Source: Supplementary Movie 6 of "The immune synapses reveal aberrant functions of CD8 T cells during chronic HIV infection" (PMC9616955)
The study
The authors place CD8 T cells, purified from the blood of people with or without HIV, on glass-supported planar lipid bilayers that mimic a target cell surface. The bilayers carry anti-CD3 antibody, which binds the T-cell receptor complex, and ICAM-1, the ligand of the integrin LFA-1. They compare the contacts that different cells make with the bilayer.

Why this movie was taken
It is the bright-field view of a cell whose fluorescence and interference reflection images are shown in a companion movie. It shows the outline and shape of the cell body. This is a single grey-scale panel, so no fluorescent marker is visible. Images were taken at 37 °C with a 60x objective on a confocal microscope, every 2 min for 30 min (16 frames), after cells were loaded on the bilayer. The donor's infection status, the T-cell subset and the scale are not given for this movie.

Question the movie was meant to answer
What do the shape and position of the cell do over time while it is on the bilayer?

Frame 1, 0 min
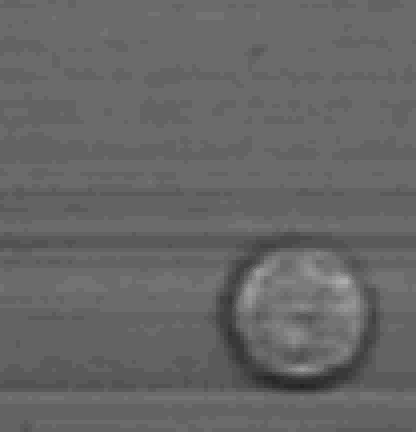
The system is a single human CD8 T cell resting on a synthetic target-cell surface. Mobile anti-CD3 in the bilayer can engage the T-cell receptor complex, and ICAM-1 can bind the integrin LFA-1. In other T-cell work, receptor signalling raises LFA-1 affinity and drives Arp2/3-dependent actin outward, so the cell flattens. Adhesion can then settle into a symmetric, stationary synapse with an integrin ring, or the symmetry can break and the cell crawls with a leading lamellipodium and trailing uropod, a motile contact called a kinapse. Stable contact helps a killer cell confine its lytic granules to one target; a moving one shortens the time spent at each place. This movie asks which way the cell's body behaves.

At the start the cell is unpolarised: its outline is nearly circular and smooth, with no visible lamella, protrusion or tail, and the bilayer next to it is empty. The sharp refractive rim suggests a thick, still rounded body. The mottled interior probably reflects the nucleus and organelles, but none can be identified. Bright-field cannot show what is engaged underneath; the companion images of this cell show a roughly symmetric close contact, about as wide as the body, with ICAM-1 already gathered in it. The round body therefore sits above an adhesion that is already established.

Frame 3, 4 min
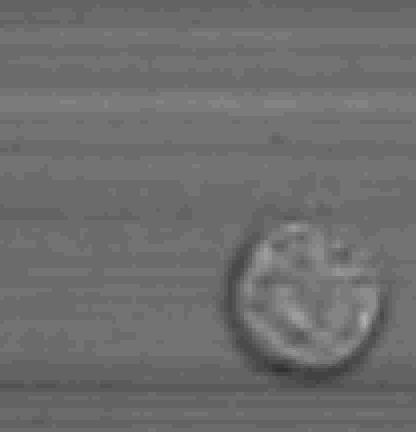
The T cell's body breaks its radial symmetry within the first 2 min. On one flank the smooth, refractile edge is replaced by a notch bordered by faint, low-contrast material, while the opposite side stays rounded and sharply rimmed. At 4 min the change persists on the same flank, now with small irregular projections, so it looks like a sustained polarity rather than a passing ruffle.

Loss of refractile contrast suggests that this flank has thinned. The companion images support this: close contact and ICAM-1 continue beneath the notch at both 2 and 4 min, so the membrane there is spread and attached, not retracted. Actin polymerisation downstream of T-cell receptor and LFA-1 engagement probably holds out this thin lamella, with the thicker body behind it. At 2 min the companion also shows anti-CD3 gathered at the centre of the contact inside ICAM-1, a brief synapse-like pattern, so the body loses its symmetry while the contact below is still nearly symmetric. The body has shifted only a small fraction of its diameter, roughly toward the altered flank, and no uropod is visible, so polarisation is clearer than migration so far.

A second cell at the field edge at 2 min is gone by 4 min, so it did not stay there.

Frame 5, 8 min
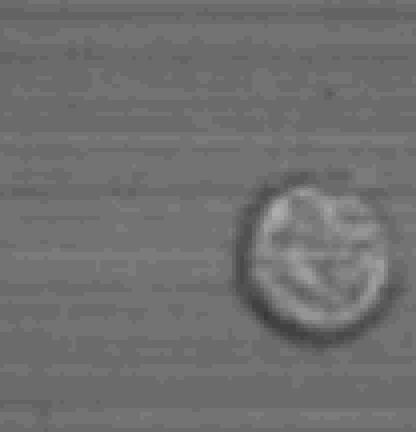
The T cell now shifts as a whole, by roughly a quarter of its diameter over 4 min, toward the side that includes the altered flank. Most of the displacement comes before 6 min, when the body is slightly elongated; by 8 min it is rounder again. The interior keeps nearly the same arrangement, so the cell translates rather than rolls. This fits slow crawling, in which actin probably pushes the front while LFA-1 bound to ICAM-1 provides traction and myosin brings up the rear. The companion images show close contact throughout, which argues against loose sliding, and the contact moves forward faster than its anti-CD3 cluster, which comes to lie toward the rear. Stage drift could still add to the shift, but it could not separate the two.

The ragged flank becomes more continuous: by 8 min a low-contrast lobe fills the notch, bounded inside by a refractile ridge. Thicker cytoplasm has probably advanced into the attached, thin lamella. The persistent asymmetry favours a front, but no uropod is visible, so this is not yet a classic hand-mirror migrating shape.

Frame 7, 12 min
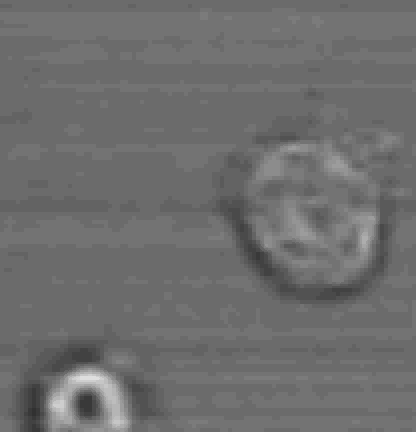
The T cell is now better described as crawling, with a thin front and a thicker rear. It advances by about a third of its diameter over 4 min, along the earlier path, and its two ends take turns. At 10 min the front has extended by about a fifth of a diameter while the rear lags and tapers; by 12 min the rear has moved up by a similar amount while the front gains less. This fits protrusion, probably by actin, followed by myosin-driven retraction and release of rear LFA-1 adhesions.

Faint, ragged material reaches beyond the thick body on the leading flank, strengthening the lamella reading over a refilled bleb, though its outer part may be a ruffle lifted off the bilayer. The rear stays smooth and refractile without a distinct uropod. The interior pattern keeps its orientation, so the cell is not rolling.

A second, smaller-looking, more refractile cell enters and moves partly the same way. The companion images show no close contact or ICAM-1 gathering where it lies, so it is probably loose and its movements say little about stage drift. A small speck ahead stays nearly still from 8 to 12 min while the cell advances, which argues against drift here, although it shifted by about a third of a diameter before 8 min and so is not a fixed mark.

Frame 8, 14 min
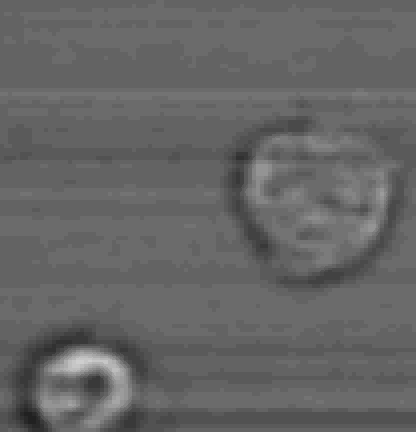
The T cell keeps its polarity but slows, and its front consolidates. The body moves forward by only about a tenth of its diameter in 2 min, less than in the preceding interval. The rear edge still advances while the body broadens toward the front, giving a wide front and narrower, rounded rear. The ragged material ahead of the body has largely gone, replaced by a smoother, low-contrast edge closer to the cell. Probably thicker cytoplasm filled part of the lamella and a raised ruffle folded back. The companion images show the attached edge still advancing by about a tenth of a diameter, so adhesive protrusion has not stopped and this is a slower step rather than a full pause.

The interior mottling is rearranged, so its earlier steadiness no longer holds. Organelles or the nucleus may have shifted, though a small focus change could contribute.

The second cell remains rounded and highly refractile and moves in a similar direction, but without visible attachment in the companion images it cannot reveal drift. The cell's front now reaches about where the speck lay, so the speck no longer helps either.

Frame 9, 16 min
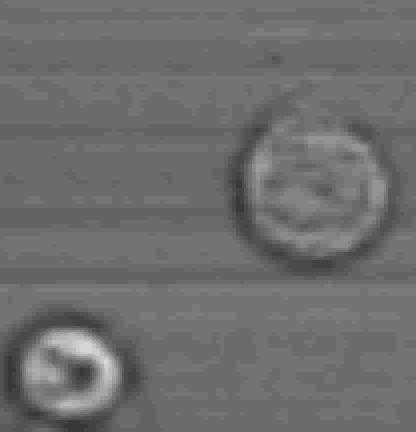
The T cell extends a new visible protrusion while its thick body barely moves. Low-contrast material with a faint curved margin now reaches about a quarter of a cell diameter ahead of the body on the leading flank, where the edge had drawn close at 14 min. Behind it the body has rounded up from its broad-fronted shape, and a refractile rim runs along the base of the lobe. The companion images show close contact under much of this lobe, so it is largely an attached lamella, not a bleb: actin probably pushes out a thin sheet before the cell body follows. The front has re-formed on the same side, so polarity outlasted the change of shape.

The rear advances by about a tenth of a diameter, a slow retraction. The rounded second cell shifts by a similar distance, but as a cell with no visible close contact it may simply be carried by fluid. The speck now lies farther ahead; if it is the same one, it moves on its own and cannot settle how much drift there is.

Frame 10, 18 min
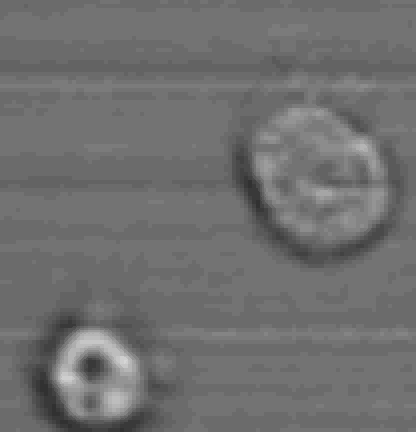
The T cell completes the step begun at 16 min: its thick body moves into the new lobe. The body's front edge advances by about a sixth of a diameter while the rear gains less than a tenth, so the cell lengthens into an oval. Faint, irregular material still lies ahead, and the companion images show close contact beneath its inner part, so a lamella persists while cytoplasm flows in behind it. The rear may still be held by adhesions, or myosin contraction has not yet caught up. The companion's anti-CD3 cluster lies at this rear edge, so receptor contacts as well as LFA-1 could be holding it. This supports the protrusion-first cycle.

The second cell changes too. Its round outline becomes angular, its interior rearranges, and small, faint patches interrupt its dark rim on two sides. The companion images show no close contact or ICAM-1 gathering there, so these are unlikely to be protrusions spreading on the bilayer; rolling or a change of height is more likely. It shifts sideways by about a quarter of its diameter, while the first cell shows no matching sideways step, as expected of a loose cell moving on its own.

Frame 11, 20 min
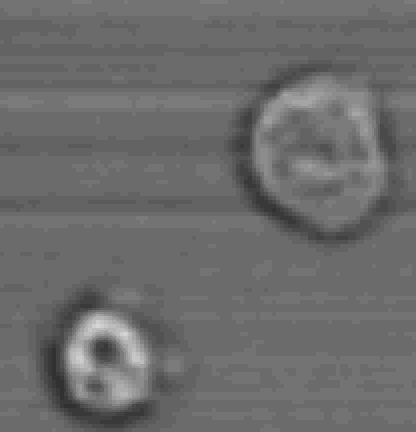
The T cell carries its body into the ground its lamella held at 18 min, and now the rear follows. The thick front advances by about a quarter of a diameter, to roughly where the faint, ragged material lay, while the rear gains about a seventh and tapers to a blunt point. Cytoplasm probably filled the lamella as myosin contraction drew in the rear and adhesions there released, although no distinct uropod has formed. In the companion images the blunt point lies beside the anti-CD3 cluster, so the receptor-rich part of the contact is now at the rear. Most of the front now has a smooth, refractile rim, so the thin lamella has filled, retracted or fallen below bright-field contrast; one front corner stays low in contrast and may be where protrusion continues.

The second cell moves by about a fifth of its own diameter, partly in the same direction, with its interior pattern kept, so it translates rather than rolls. Faint patches remain on the same two flanks, but the companion still shows no close contact there. Its movement therefore does not measure drift shared with the first cell.

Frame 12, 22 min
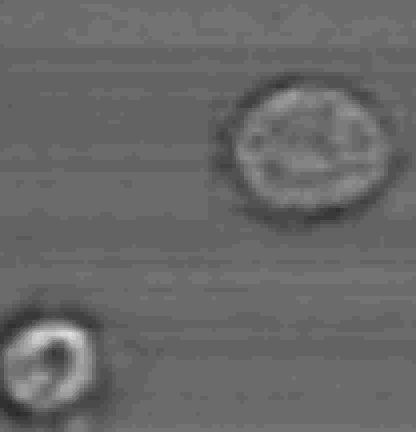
The T cell's body stops advancing and loses its front–rear shape. Its rear draws in by about a seventh of a diameter, removing the blunt point, but this time the thick front also withdraws slightly, by less than a tenth. Both flanks bulge sideways, leaving a smooth oval broadest across its former path, with little net movement. One end of the oval is drawn into a small point, and the companion images show a narrow spur of close contact there, so the cell is probing sideways, not only rounding up. The old contact front is not withdrawn beneath it. Myosin contraction probably shortened the old axis and displaced cytoplasm sideways while forward actin pushing slowed. The low-contrast front corner has disappeared, so my suggestion of continuing protrusion there is not supported. The interior largely keeps its arrangement and position, so the cell changes outline rather than rolling. This may be another pause or the start of a turn; the lateral spur favours a change of direction without settling it.

The second cell moves sideways by about two-thirds of its diameter, and its interior pattern appears turned. With no close contact in the companion images, it is probably rolling or carried loosely.

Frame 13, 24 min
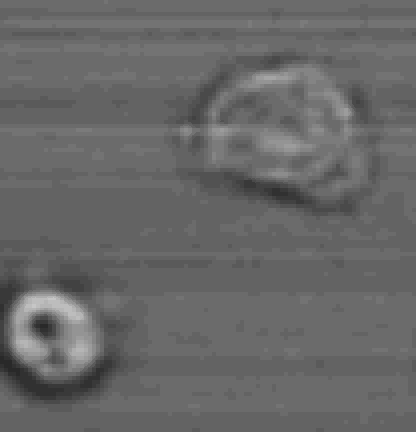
The T cell ends its pause by breaking symmetry again, changing from a smooth oval to an angular, wedge-like shape. Its thick body shifts by about a fifth to a quarter of its diameter, partly across the former path, which favours a turn over simple resumption. It moves away from the flank that was pointed at 22 min, so that lateral probe was not the one that won. The interior keeps its arrangement as it shifts, so the cell translates rather than rolls.

A thin, low-contrast lobe now lies outside the refractile body margin at the corner away from this shift, mostly on ground the body covered at 22 min. The companion images show close contact and ICAM-1 still under it, so myosin contraction probably drew the thicker cytoplasm away while LFA-1 adhesions held this membrane, leaving a tail-like remnant. A tiny refractile point lies beside the opposite edge, where the companion shows close contact newly extending with little ICAM-1. The point is therefore probably part of a new leading edge rather than debris.

The second cell moves along the former path by about a third of its own diameter, with its interior again turned, consistent with its lack of close contact. Stage drift does not explain the first cell's turn: the companion's anti-CD3 deposit keeps its rear end in place.

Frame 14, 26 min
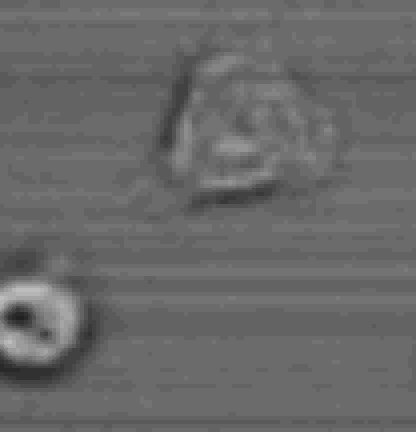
The T cell moves its thick body farther away from the thin lobe, by about a quarter of its diameter, roughly continuing the shift begun at 24 min. This now looks like renewed crawling rather than a change of shape in place. The lobe stays on the trailing side and is carried forward with the body, which favours the tail-like remnant over a new lamella. Probably LFA-1 adhesions there are being released as myosin draws the rear in, though it forms no sharply defined uropod.

The advancing side is broad and nearly straight, and it reaches the ground where the tiny refractile point lay, so that point was either taken up or overrun. Faint material lies beyond one front corner, and the companion images show a spur of close contact there, so it is probably a new thin, attached protrusion. Contact under the advancing side has gathered little ICAM-1, while ICAM-1 is stronger toward the rear, as expected of a kinapse with a freshly spread front. The rim is weaker away from the two sharp sides, suggesting flattening, unless focus changed.

The second cell shifts in a similar direction by about half that distance, with a slightly turned interior. This is not shared stage drift: the rear end of the companion's anti-CD3 deposit stays in place under the moving cell.

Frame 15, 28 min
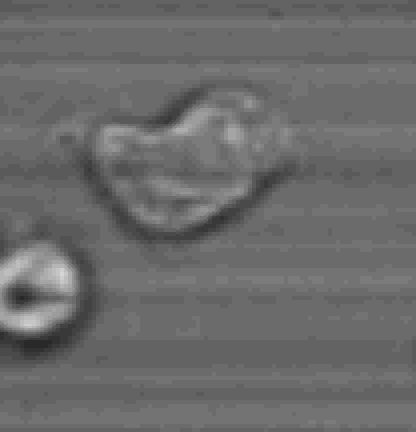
The T cell takes one of its largest steps so far and elongates along the new direction, so the turn has become renewed crawling. Its thick front advances by nearly half a diameter and the thin trailing lobe by about a quarter, so the rear follows but lags. The front covers the ground where faint material lay beyond its corner at 26 min, supporting that material as a thin protrusion; new faint, ragged material now lies ahead, probably the next one. Actin probably drives this front while adhesions delay the rear. In the companion images the rear holds a stretched anti-CD3 cluster that has begun to shed a piece, so receptor contacts as well as LFA-1 may be resisting.

One flank becomes concave, giving the body a kidney shape, and the contact beneath is bent in the same way. The front lobe has perhaps outrun the bulkier cytoplasm, or cortical contraction has indented that side. The interior rearranges, but the thin lobe stays at the back, so polarity persists. The stronger rim weakens my flattening suggestion at 26 min.

The second cell moves by about a third of its own diameter toward the first cell's path. No contact between the cells is visible. The end of the anti-CD3 deposit stays in place, so stage drift does not explain the first cell's step.

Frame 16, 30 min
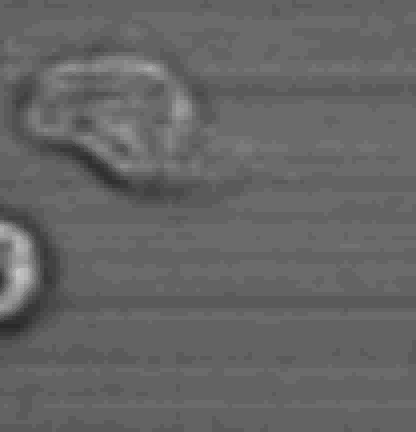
The T cell ends the movie still crawling, with its front outpacing its rear. The thick body advances by about half a diameter, while the tip of the thin trailing lobe gains only about a quarter, so the lobe is drawn into a fainter, longer, uropod-like tail. In the companion images ICAM-1 lies mainly under the rear half of the body, whereas the outer tail lies over a broken trail of anti-CD3. Receptor–anti-CD3 clusters may therefore hold or pull at the tail tip more than LFA-1 does. In other work, T cells that turn a synapse into a kinapse leave trails of receptor-bearing vesicles (PMC6748831), so some of this trail may already be shed. Actin probably drives the front, where faint ragged material again lies ahead.

The concave flank at 28 min has filled and bulges outward, while the flank facing the second cell is now concave. The kidney shape was therefore transient, probably cytoplasm and cortex shifting as the cell steers slightly.

The second cell moves in a similar direction by about half its own diameter, partly leaving view. Shared drift does not explain the first cell's step: the far end of the anti-CD3 trail is where it was at 28 min.

Across 30 min the cell moves, pauses, turns and moves again, a kinapse-like behaviour rather than a settled stationary synapse; bright-field alone cannot show its adhesion pattern.

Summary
The system is a human CD8 T cell on a bilayer carrying anti-CD3 and ICAM-1. In other T-cell work, receptor signalling and LFA-1 adhesion drive actin spreading, which settles into a symmetric synapse or breaks symmetry into a motile kinapse.

This cell starts round and smooth at 0 min, above a contact that the companion images show is already broad. One flank thins within 2 min while staying attached. By 12 min faint, ragged material, probably an actin-driven lamella, leads a thicker rear. Front and rear advance in turn, with a slower step at 14 min and a new lobe at 16 min that the body fills by 18–20 min. By 18 min the body has shifted about one diameter. At 22 min the body stops and widens on both flanks into a smooth oval. At 24 min it becomes wedge-shaped and turns by roughly a right angle. It then covers slightly more than one diameter by 30 min, trailing a stretched, low-contrast tail. Myosin contraction and delayed release of rear adhesions probably shape that rear.

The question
The movie answers the question. The cell changes from a round to a polarised, repeatedly reshaped body (0, 12, 18, 24, 30 min) and ends almost two diameters from its start. It shows no lasting symmetric, stationary phase, so the behaviour is kinapse-like. The companion images agree: anti-CD3 is central at 2 min, lies toward the rear by 8–12 min and is drawn into a trail by 30 min.

The crawling is firmest at 24–30 min, when the far end of that trail stays in place while the cell moves on. Before 22 min nothing is clearly fixed, so some drift remains possible, but the contact still moves forward relative to its own anti-CD3 cluster. The second cell cannot measure drift, because it shows no close contact with the bilayer. Bright-field alone cannot show the adhesion pattern, and one cell cannot represent a donor or subset. This matters because, in other work, naive human CD8 T cells spent more time as kinapses and memory cells mostly formed synapses (PMC5775504).

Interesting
First, the cell probes sideways before it turns (22–24 min). The side of the oval that is pointed at 22 min is not the side it later follows. Competing protrusions may have been tested and one kept. I am fairly confident of the turn, but not of its cause. Live F-actin imaging at shorter intervals, with fixed beads to remove drift, would test this.

Second, a clear trailing tail appears only after the turn and lengthens by 30 min. Its outer part lies over anti-CD3 clusters with little ICAM-1, so T-cell receptor contacts, rather than LFA-1 alone, may hold it. I am moderately sure, since the tail is faint. Lowering anti-CD3 density, or blocking myosin or LFA-1, should change its length in different ways.

Third, the second cell stays smaller and highly refractile, often appearing to turn, and leaves no close-contact shadow or ICAM-1 gathering on the same bilayer. It may be unresponsive, newly landed, dying or another cell type. I am confident that it is not spread on the bilayer, but not of why. Viability dye, CD8 and LFA-1 staining, and calcium imaging would separate these.

